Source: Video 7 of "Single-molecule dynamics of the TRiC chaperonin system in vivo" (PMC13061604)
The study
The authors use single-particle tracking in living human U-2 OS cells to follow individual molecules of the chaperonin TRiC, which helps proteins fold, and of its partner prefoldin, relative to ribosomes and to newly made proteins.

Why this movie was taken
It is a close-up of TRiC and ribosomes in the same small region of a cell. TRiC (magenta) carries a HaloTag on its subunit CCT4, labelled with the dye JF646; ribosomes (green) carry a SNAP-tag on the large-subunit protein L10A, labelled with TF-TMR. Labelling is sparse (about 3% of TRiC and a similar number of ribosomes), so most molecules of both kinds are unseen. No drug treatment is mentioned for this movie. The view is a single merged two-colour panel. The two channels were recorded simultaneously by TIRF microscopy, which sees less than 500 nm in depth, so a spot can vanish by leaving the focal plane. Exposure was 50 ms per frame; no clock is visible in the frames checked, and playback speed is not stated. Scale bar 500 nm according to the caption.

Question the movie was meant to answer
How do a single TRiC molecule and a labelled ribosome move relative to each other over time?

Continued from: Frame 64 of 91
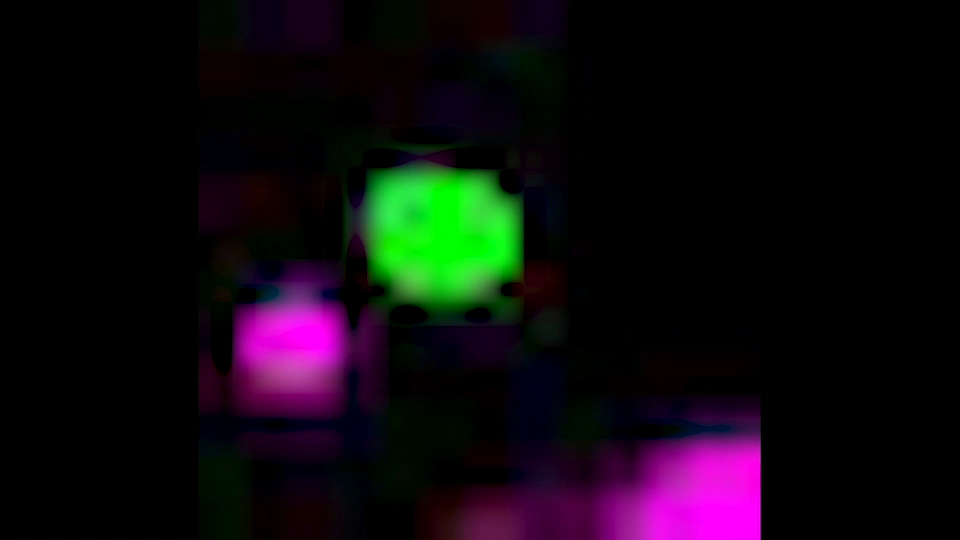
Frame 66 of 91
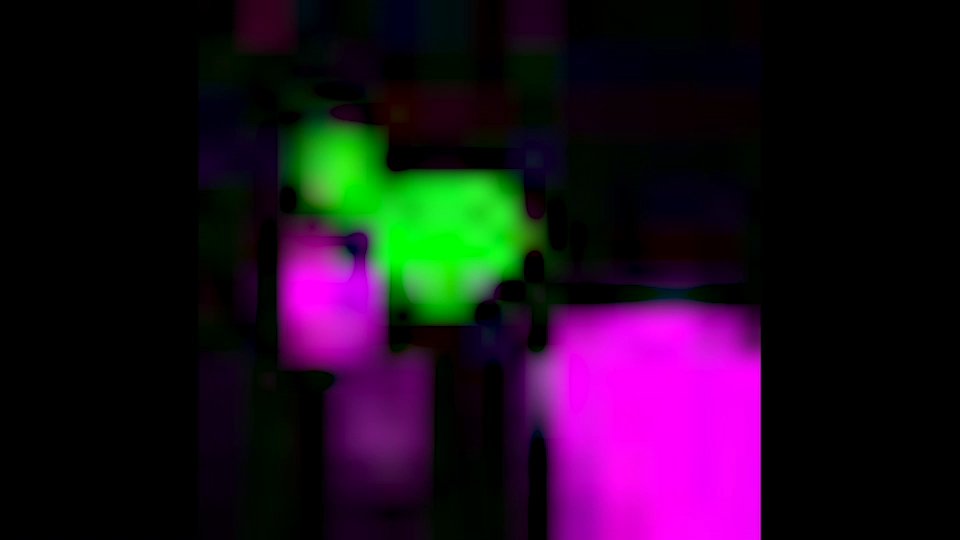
The TRiC that had paused beside the ribosome now comes into contact with its edge, while the ribosome hardly moves. Its CCT4 signal broadens and touches the ribosome at frame 65, then at 66 is compact again along its flank, about half a spot-width or slightly more from its position at 64. The side-by-side offset still argues against a tight complex.

A second, smaller L10A signal appears at 66, touching both the ribosome and TRiC. This ribosome may have drifted in, risen into the illuminated layer, or recovered from a dark dye state. If it was already there unseen, it would support the idea that TRiC was held by a neighbouring ribosome, perhaps in the same polysome, but one frame cannot show that.

The corner TRiC signal vanishes at 65, and a much larger, very bright one fills that side at 66, not quite reaching the ribosome. That abrupt arrival probably reflects several mobile TRiCs, since smearing a single molecule should dim it.

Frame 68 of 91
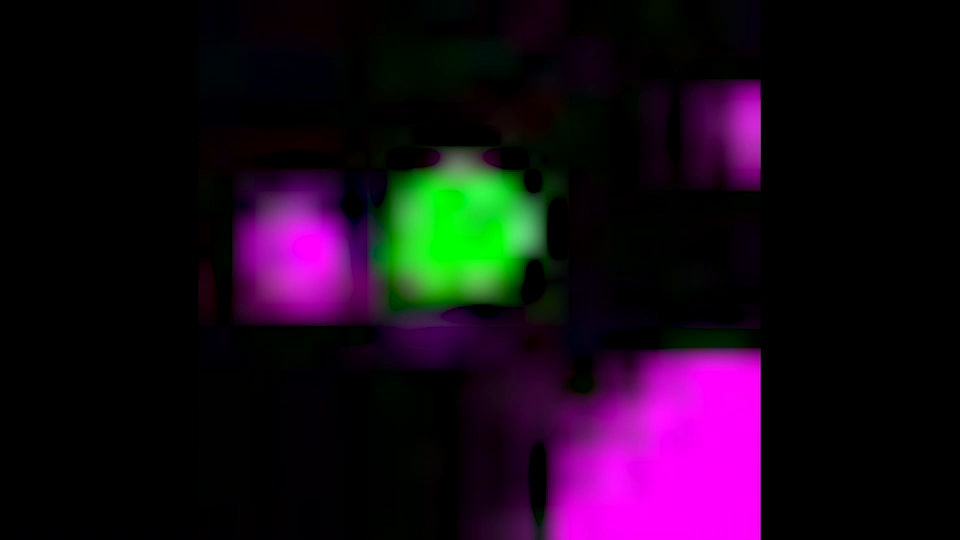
The TRiC beside the ribosome stays close, but the second ribosome does not remain visible with it. By frame 68 the smaller L10A signal no longer stands out, while the CCT4 signal has moved about half a spot-width, broadened and come level with the main ribosome, leaving only a narrow dim gap. The second ribosome may have diffused away, moved deeper or lost dye signal, so it gives little support to my suggestion that it was holding TRiC. The main ribosome also shifts slightly in partly the same direction, but one unequal step does not establish joint travel.

The very bright TRiC signal pulls back toward the corner yet remains. That persistence makes independently diffusing molecules a less complete explanation than I gave at 66; several TRiCs on a slow, large structure is also possible, as is continual replacement. Another TRiC appears at the far edge, clear of the ribosome. Frame 67 repeats 66, so this is one recorded step.

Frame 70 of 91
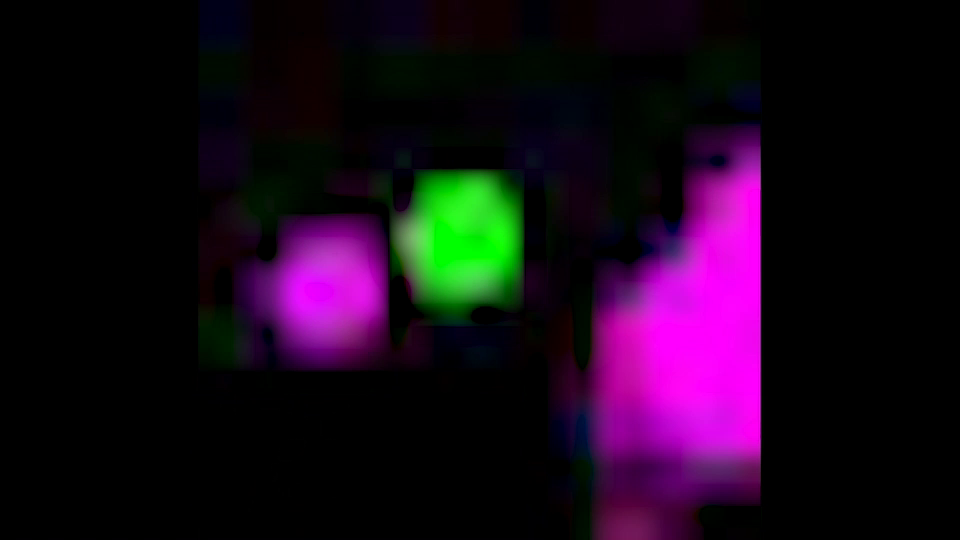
TRiC remains beside the ribosome in a loose pairing, neither separating nor binding visibly. At frame 69 the CCT4 signal moves about a third of a spot-width along the ribosome's flank. The ribosome shifts a little the same way, and both then nearly hold their places at 70 with a narrow gap between them. This is the second step in which the ribosome partly matches TRiC's direction, but again by much less, so drift of the surrounding cytosol or a flexible tether through a shared polysome fits better than a rigid complex.

The bright TRiC signal in the corner is lost at 69, leaving only a faint one nearer the ribosome, and a large, bright one fills the region's margin again at 70, farther along it. This weakens my suggestion at 68 of several TRiCs on a slow structure. Rapid exchange of mobile TRiCs, or a bright assembly moving in and out of the region or illuminated layer, is more likely. None of it reaches the ribosome.

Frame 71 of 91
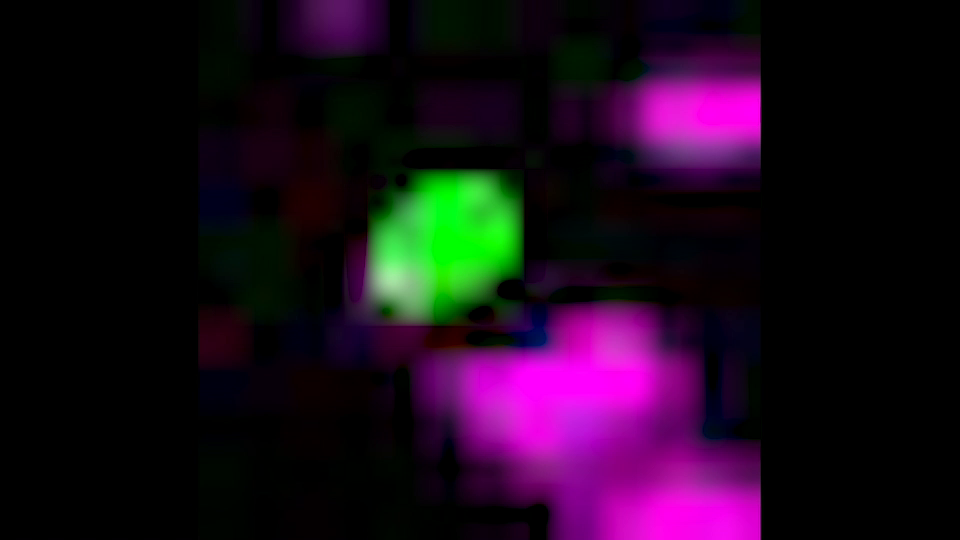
The loose pairing ends at frame 71: TRiC is no longer a distinct neighbour, while the ribosome stays in place. The compact CCT4 signal beside it is lost in one step, and a pale patch of mixed CCT4 and L10A signal appears on the ribosome's near side. TRiC may have stepped a little over half a spot-width onto the ribosome's edge, perhaps to engage a nascent chain, but the CCT4 contribution is weak. Departure, movement deeper or dye loss, with only residual overlap, is equally possible. The ribosome's signal also widens slightly toward that side, which could be its own small motion or the second ribosome returning. Only persistence of the overlap could favour binding.

The large TRiC signal at the margin breaks into separate parts: one farther along the margin, one stretched beneath the ribosome without clearly touching it, and one at the corner. That favours several mobile TRiCs over the single bright assembly I allowed at 70. Another faint TRiC appears at the far edge.

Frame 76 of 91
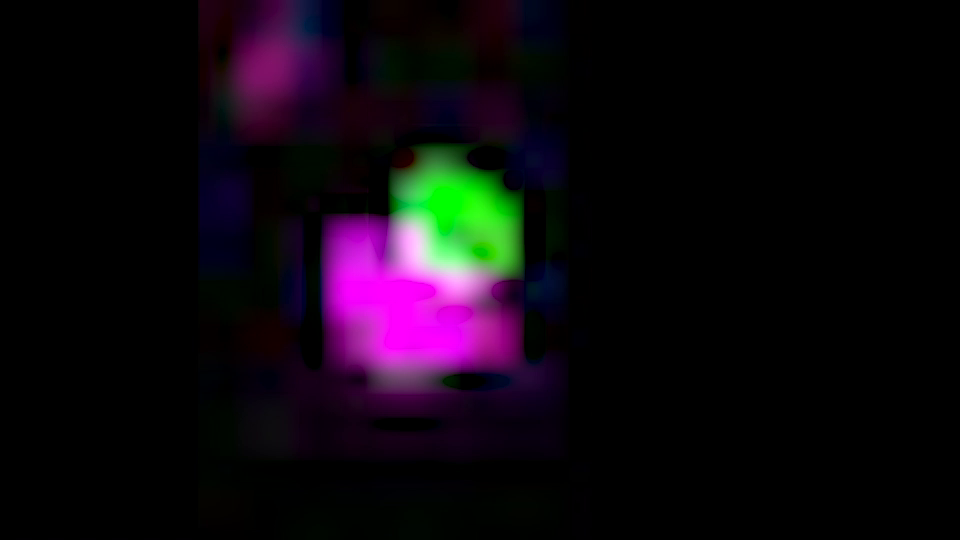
TRiC makes its closest approach yet to this ribosome, progressing from contact to near-complete coincidence, but does not stay centred on it. A large CCT4 signal abuts and slightly overlaps the ribosome at frame 73, becomes smaller and overlaps its edge at 74, then covers most of the L10A signal at 75, with the two centres nearly aligned and little CCT4 signal left outside. By 76 most of it lies off to the side again, with only an edge still overlapping.

This makes brief engagement of a nascent chain plausible, as at 56, because a compact TRiC coincides with the ribosome instead of passing beside it. The coincidence lasts only one recorded image, although overlap of some extent spans four. Shared travel is still missing: between 75 and 76 TRiC and the ribosome shift apart in roughly opposite directions. A loosely tethered chaperonin could do this, and so could successive TRiCs passing by; the broad signals at 73 and 76 probably include more than one molecule.

The bright margin TRiCs have left or moved out of the illuminated layer: only a trace remains in the corner at 74 and 75. Very dim signals there could be missed, but ones as bright as those at 70 and 71 would have shown.

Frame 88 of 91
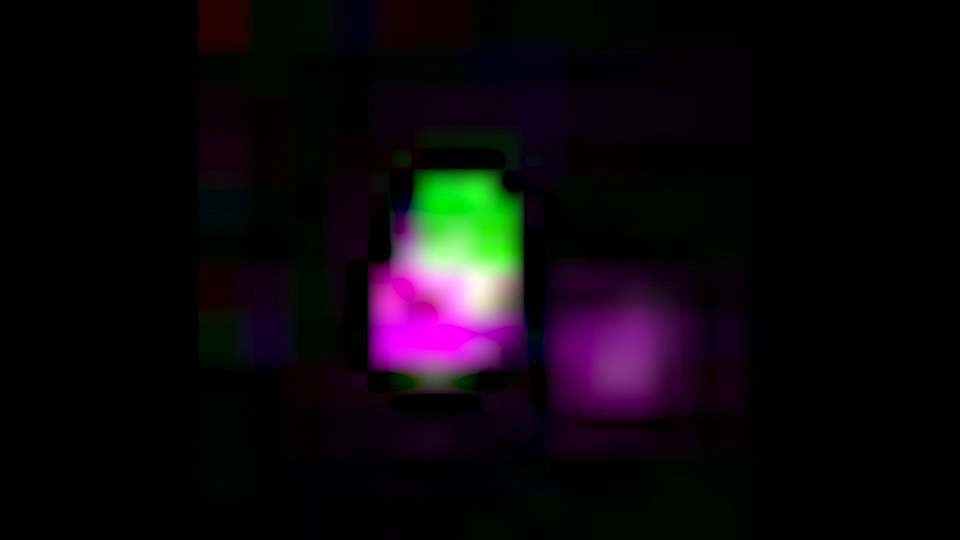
TRiC now keeps its longest contact with this ribosome: CCT4 signal overlaps part of it in every recorded image from frame 73 to 88, about 0.6 s at 50 ms each. A single freely diffusing chaperonin should have left, so either something retains TRiC here or successive visitors replace one another. Yet since the coincidence at 75 the two centres have stayed roughly half to one spot-width apart, probably a few hundred nanometres, farther than a TRiC on this ribosome's own nascent chain should sit. Attachment to a neighbouring unlabelled ribosome in the same polysome, or to another local structure, fits the sustained offset better.

The CCT4 signal swells at 78, probably as other TRiCs join or pass, and is smaller again by 80. It lies mostly to one side at 80 and 81, then swings back beneath the ribosome by 83, as a flexible attachment would allow.

Between 84 and 88 three successive steps of TRiC and the ribosome match in direction and roughly in size, the first hint of joint motion. It is weak evidence: these steps are no larger than the usual wobble, and over the contact as a whole the two move without relation to each other. A fainter TRiC at 88 stands clear of the ribosome.

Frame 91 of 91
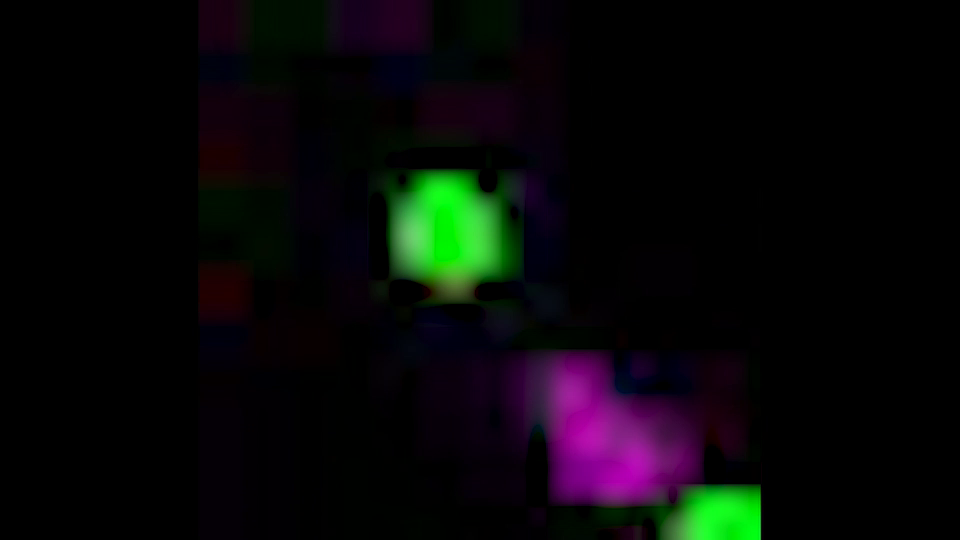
TRiC's longest contact with this ribosome ends after about 0.65 s, and the chaperonin again does the leaving. Its CCT4 signal stretches away from the ribosome at frame 89 while still overlapping its edge, merely abuts it at 90, and by 91 the ribosome stands alone with little movement. A TRiC signal now lies about two spot-widths away. This fits release after a retained interaction, but the sustained offset during the contact leaves open whether TRiC was held by this ribosome or by an unlabelled neighbour, and loss of the original molecule and arrival of another would look similar. The persistent L10A signal does not reveal whether the ribosome is still translating.

The departing or replacement TRiC is elongated and touches another ribosome signal newly visible at the region's corner. That could be the start of another encounter, but one frame shows only proximity.

The matched motion hinted at between 84 and 88 did not continue: at 89 the chaperonin and the ribosome shift in opposite directions. The movie therefore supports transient, possibly tethered contacts without establishing sustained joint travel.

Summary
TRiC is an ATP-driven folding chamber that can receive proteins during or after translation. Here, mobile TRiCs repeatedly visit a slow ribosome. At frame 1 the labelled TRiC and ribosome are far apart. A second ribosome appears by frame 3 and, if it is one particle throughout, wobbles in nearly the same place to frame 91. The first TRiC lingers beside it, overlaps it at 10, then jumps without it at 26. Other TRiCs overlap it at 36–40 (about 0.15 s) and 50–56 (about 0.25 s), and a compact one nearly coincides with it at 56. One pauses alongside at 61–70 with only brief edge contact. The longest contact, 73–89, lasts about 0.65 s, with the centres nearly aligned only at 75, before TRiC separates at 90–91. Every fifth frame repeats its predecessor, so the 91 frames hold 73 recorded images, about 3.6 s at 50 ms each. Retention near the ribosome is plausible; binding to its nascent chain is not shown.

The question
Partly answered. TRiC and the ribosome move largely independently: the ribosome stays almost still while TRiC approaches, overlaps, shifts around it and leaves. Frames 26–28 show TRiC stepping alone, 36–43 a short encounter, 50–58 a longer one, and 73–91 the longest contact and separation. During that contact the two sets of steps are unrelated overall. Three steps match between 84 and 88, but they are small and stop at 89, so sustained joint travel is not demonstrated. Apart from 75, the centres stay half to one spot-width apart through 73–89, too far for a directly bound pair, so a neighbouring unlabelled ribosome or another structure may hold TRiC. The ribosome moves too little for shared travel to be a strong test. Blurred spots, several labelled TRiCs, dye loss and the shallow illuminated depth leave identity and binding uncertain. The movie supports transient proximity and possibly tethered engagement, not proven binding.

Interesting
First, the ribosome stays local from frame 3 to 91: its displacement grows only from about a sixth to a third of a spot-width between one image and two seconds, and much of that may be position error. In fibroblasts even the slower β-actin mRNAs diffuse at about 0.1 µm²/s (PMC4764586), which would carry a freely moving one almost a micrometre in two seconds, about twice a spot-width here. The ribosome may belong to a polysome anchored to the ER or cytoskeleton. I am fairly confident of the confinement, but not of its cause. Tracking with an ER marker, and after puromycin or harringtonine, would test this.

Second, during the long contact TRiC keeps an offset from the ribosome but changes its position around it (frames 76–84). A neighbouring ribosome on the same mRNA or another flexible attachment could do this; successive visitors could look the same. Confidence is low to moderate. Sparser labelling with nascent-chain imaging would help, as would asking whether puromycin shortens contacts.

Third, TRiC signals become very large and bright several times (frames 38–40, 48–55, 66–71 and 78), despite sparse labelling, then disperse within a few images. Several TRiCs may meet transiently. Cryo-electron tomography of human cells finds TRiC both alone and in clusters, about a third of the clusters close to actin filaments and without enrichment at the ribosome exit tunnel (PMC13571230), so a cluster need not mean a busy polysome. Display saturation could exaggerate the size. Confidence is low. Raw intensities, photobleaching-step counting and two-colour TRiC labelling would distinguish clustering from chance crowding.

